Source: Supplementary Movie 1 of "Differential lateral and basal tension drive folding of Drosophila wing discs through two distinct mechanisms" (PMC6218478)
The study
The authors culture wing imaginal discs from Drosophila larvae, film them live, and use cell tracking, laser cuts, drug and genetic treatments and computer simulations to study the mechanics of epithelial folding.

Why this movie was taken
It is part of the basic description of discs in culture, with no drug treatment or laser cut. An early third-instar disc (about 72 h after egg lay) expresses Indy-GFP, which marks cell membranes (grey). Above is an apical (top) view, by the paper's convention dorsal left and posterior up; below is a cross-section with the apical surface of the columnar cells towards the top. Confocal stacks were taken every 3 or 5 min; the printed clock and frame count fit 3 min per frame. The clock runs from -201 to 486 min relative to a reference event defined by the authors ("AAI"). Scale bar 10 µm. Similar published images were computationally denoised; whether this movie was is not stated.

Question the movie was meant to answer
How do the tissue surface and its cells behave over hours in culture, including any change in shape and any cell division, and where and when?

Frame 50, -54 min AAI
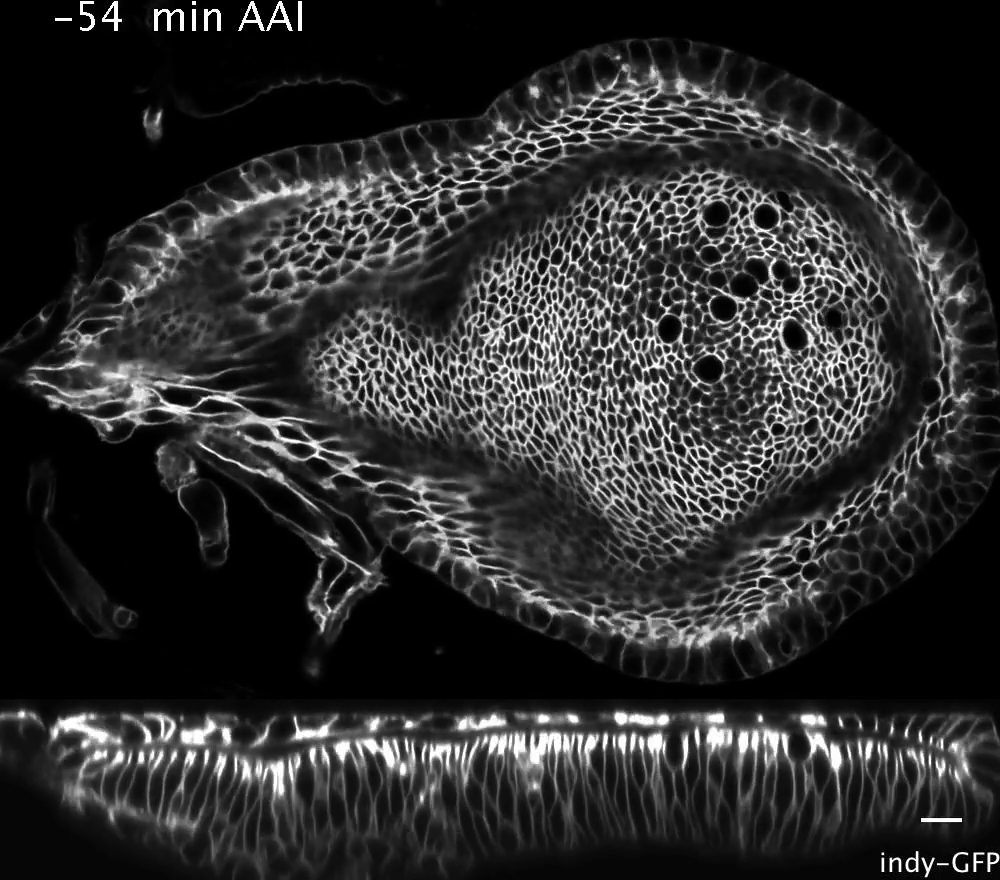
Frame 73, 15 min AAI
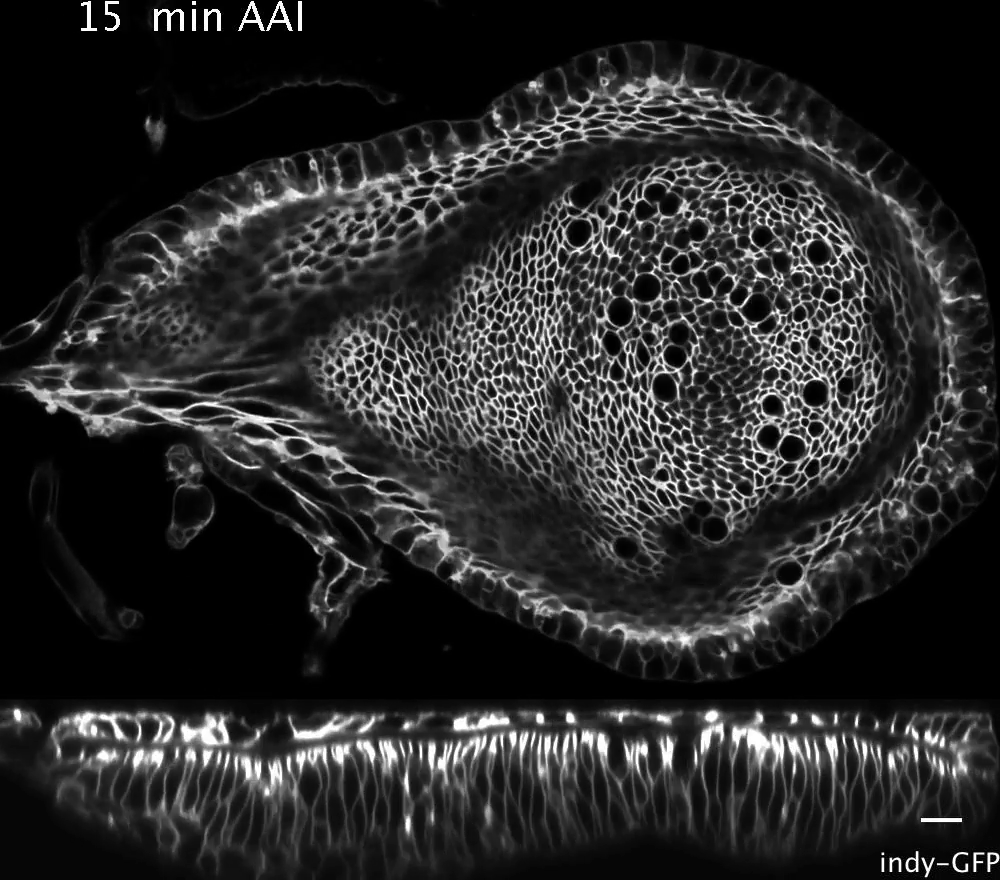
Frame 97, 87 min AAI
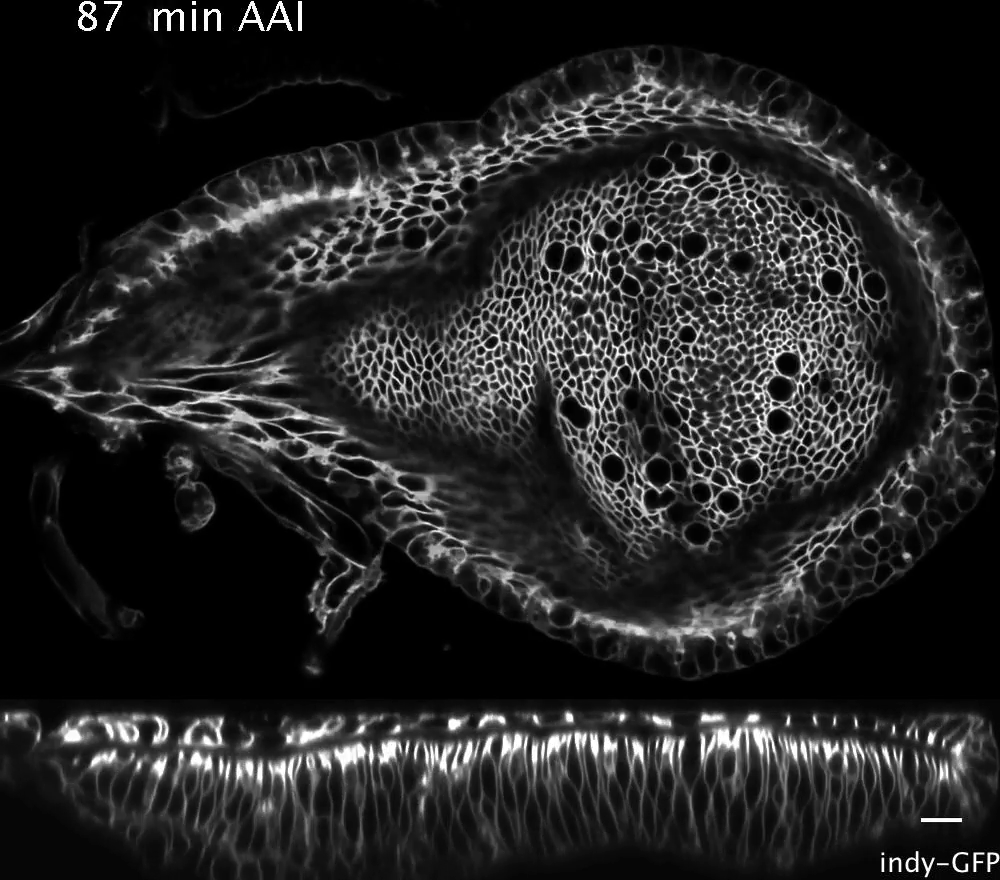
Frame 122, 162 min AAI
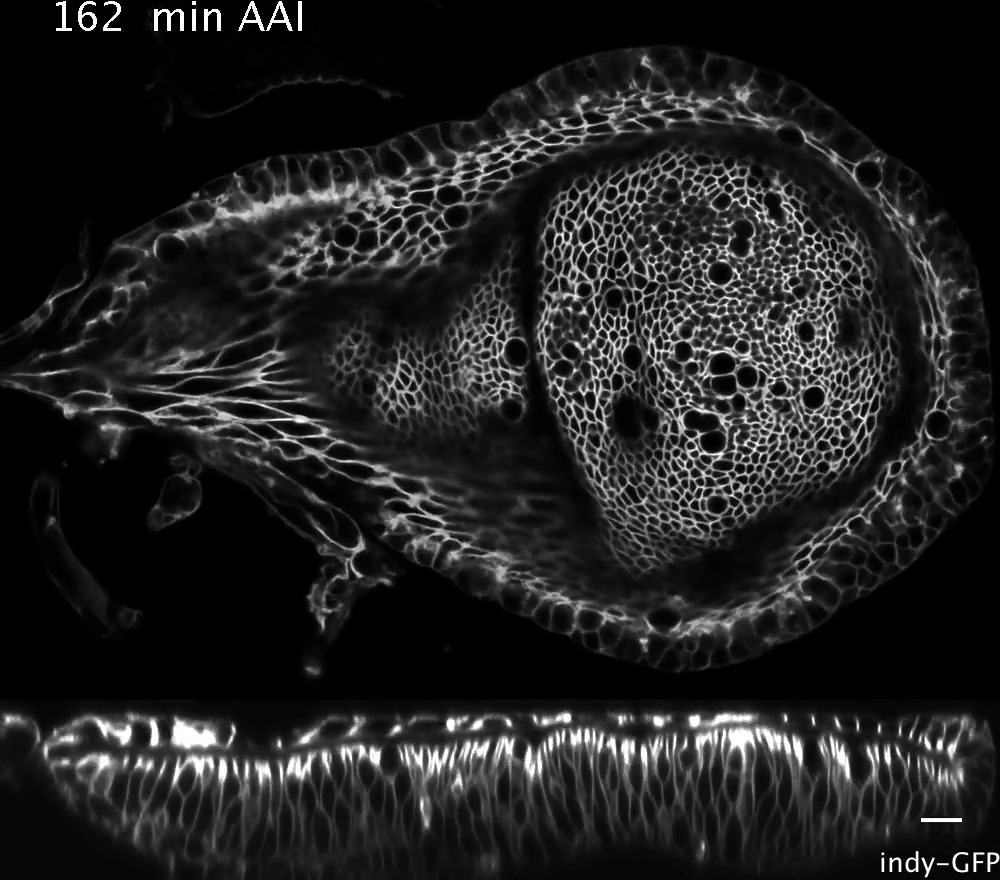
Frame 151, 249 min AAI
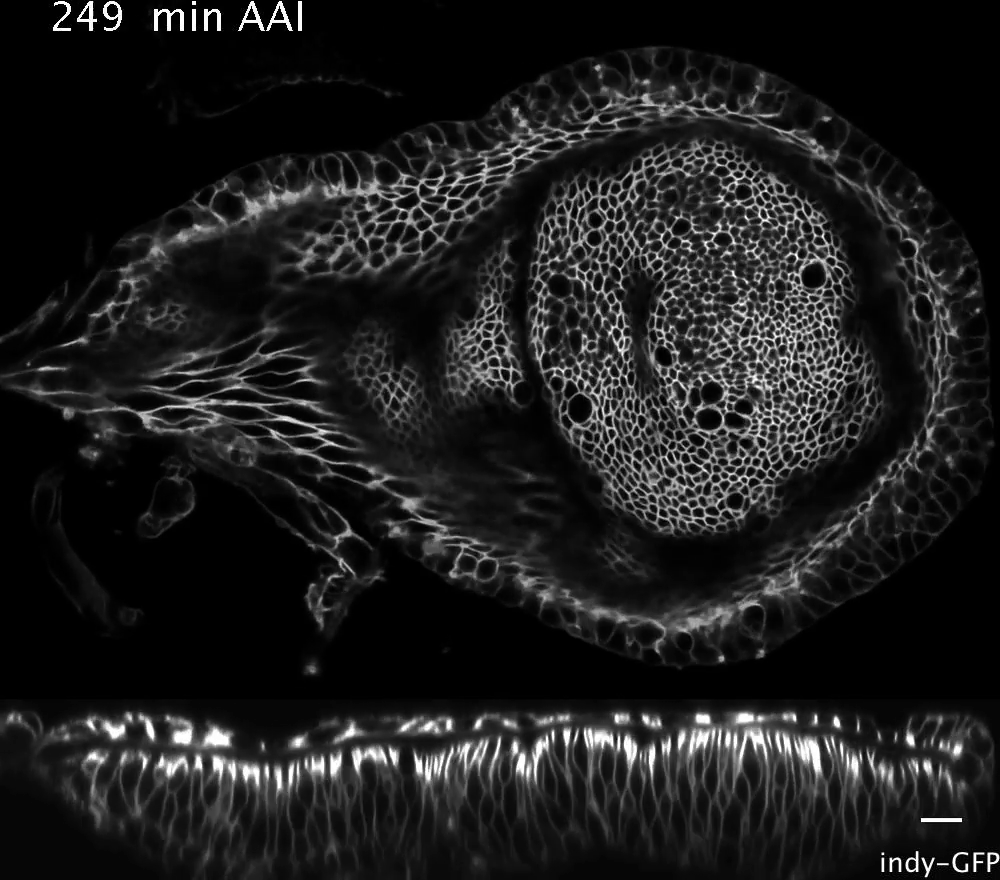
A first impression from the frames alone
The H/P boundary makes repeated abortive pits before the lasting slit forms elsewhere on the same line. Seen: a pit near -12 to 0 min fills with rounding cells and closes. Deeper pits come and go around 54-110, and a compact anterior pit lasts from about 132 to 171, then closes by about 190-210. The slit that lasts opens further posteriorly by 228 and is lined by small apices. The H/H groove, once visible, only sinks and lengthens. The two folds therefore differ in dynamics: H/H is steady, H/P is intermittent. Inference: the boundary may sit near a bending threshold that is crossed briefly by fluctuating lateral contraction, by cells rounding in the pit floor, or by both. Fluctuating lateral F-actin has been proposed for this second fold, and the pits could be its tissue-scale readout. In tracheal placodes, mitotic rounding can speed invagination, but here the pits reverse.

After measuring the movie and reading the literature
Short-lived pits precede one wing disc fold
Before the second fold of one cultured fly wing disc settled in, its line dipped into about five short-lived pits during a wave of cell divisions, though whether the divisions deepen the pits is untested.

What is untested comes first. No movie shows lateral actin and dividing cells together, the full stacks are not available, and the non-dividing condition is one disc. The pits are seen; their cause is not.

In this disc the hinge-hinge fold sinks gradually, while the hinge-pouch line dips into about five short-lived pits between frames 65 and 131 before a lasting slit appears near frame 143. The cross-section happens to cut the first one: the apical surface really sinks there, with a cell rounding at its floor, and stays shallowly dipped afterwards. Ten of 15 dark events on the line remain after everything near rounded cells is removed.

The first reader's contrast needs narrowing. With rounded cells masked, hinge-pouch depth goes 1.6, 4.2, 2.2, 4.3 and then above 6 um, but its fluctuation is 0.48 um against 0.29 for hinge-hinge, not the three-fold gap I first measured. Hinge-hinge also gave 11 events, smaller in area. And at the section row the groove shallows without becoming flat.

Why there? The pouch held rounded cells at slightly higher density, yet gave 1 event in twice the area. Division alone does not make a pit; the line is special. The paper supplies a reason: pulsatile lateral actin shortens hinge-pouch cells, which recover within minutes.

Does division add to it? Rounded cells exceed chance near 11 of 14 detector entries before, 11 during and 10 after, but these are only about five episodes, the detector partly responds to rounded cells, and at 40 px the excess during pits is not significant (p 0.058). The longest compact pit, 115-124, has little rounding during or after. Movie 2 dips without a visible rounded cell. For a contribution: the dividing control in Movie 3 shows dips that come and go, and the non-dividing disc shows none yet folds. I put a contribution of mitosis at 0.45 and actin alone at 0.40. A culture-timed burst of division could make the two coincide (Supplementary Fig 1m).

The source paper shows single times and averaged curves; I found no statement of these pits. Reversible mitosis-assisted invagination is known in trachea. This is a new case of a known kind. Needed next: depth maps with lateral actin and a mitotic marker, in several dividing and non-dividing discs.

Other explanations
Lateral actin pulses alone, mitosis coincident: 0.40. For: published shortening and recovery in about 4 min (Fig 6e), mitosis-free events, Movie 2 dips. Against: pits last up to about 30 min; none seen in the non-dividing disc, though 3-5 min sampling could alias pulses. Both rise together because culture time drives a division burst: not excluded; Supplementary Fig 1m plots cell number rising steeply after a lag in 2 cultured discs. Holes of rounded cells under a flat surface: 0.05, refuted for the first pit and for 10 events. Focus drift or peripodial shadow: 0.05; neighbours stay sharp. Bending threshold: untested.

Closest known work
PMC6218478 (source, opened): same fold, pulsatile height changes; differs in timescale and makes no link to mitosis. PMC6707767 (opened), nearest on mechanism: mitosis accelerates tracheal invagination; ordinary epidermis soon flattens after mitosis; trh mutants invaginate and return within 90 min. Left as new: repeated pits of minutes to half an hour along a wing-disc fold line before the lasting slit, in tissue where division is dispensable. Abstract only: PMC7342018, PMC7132200, PMC8896829. Kondo and Hayashi 2013 not opened.

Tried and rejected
Spatial search for the section row unstable. Two detector scripts gave no output (8, 10); spatial-background detector swamped by rim (11). Unmasked H/P depth peaks at frames 25, 108 and 172 are mitotic holes and inflated the first fluctuation estimate (19). Automatic control-mutant counts (30, 37) rejected as a pit count, because control events include mitotic holes.

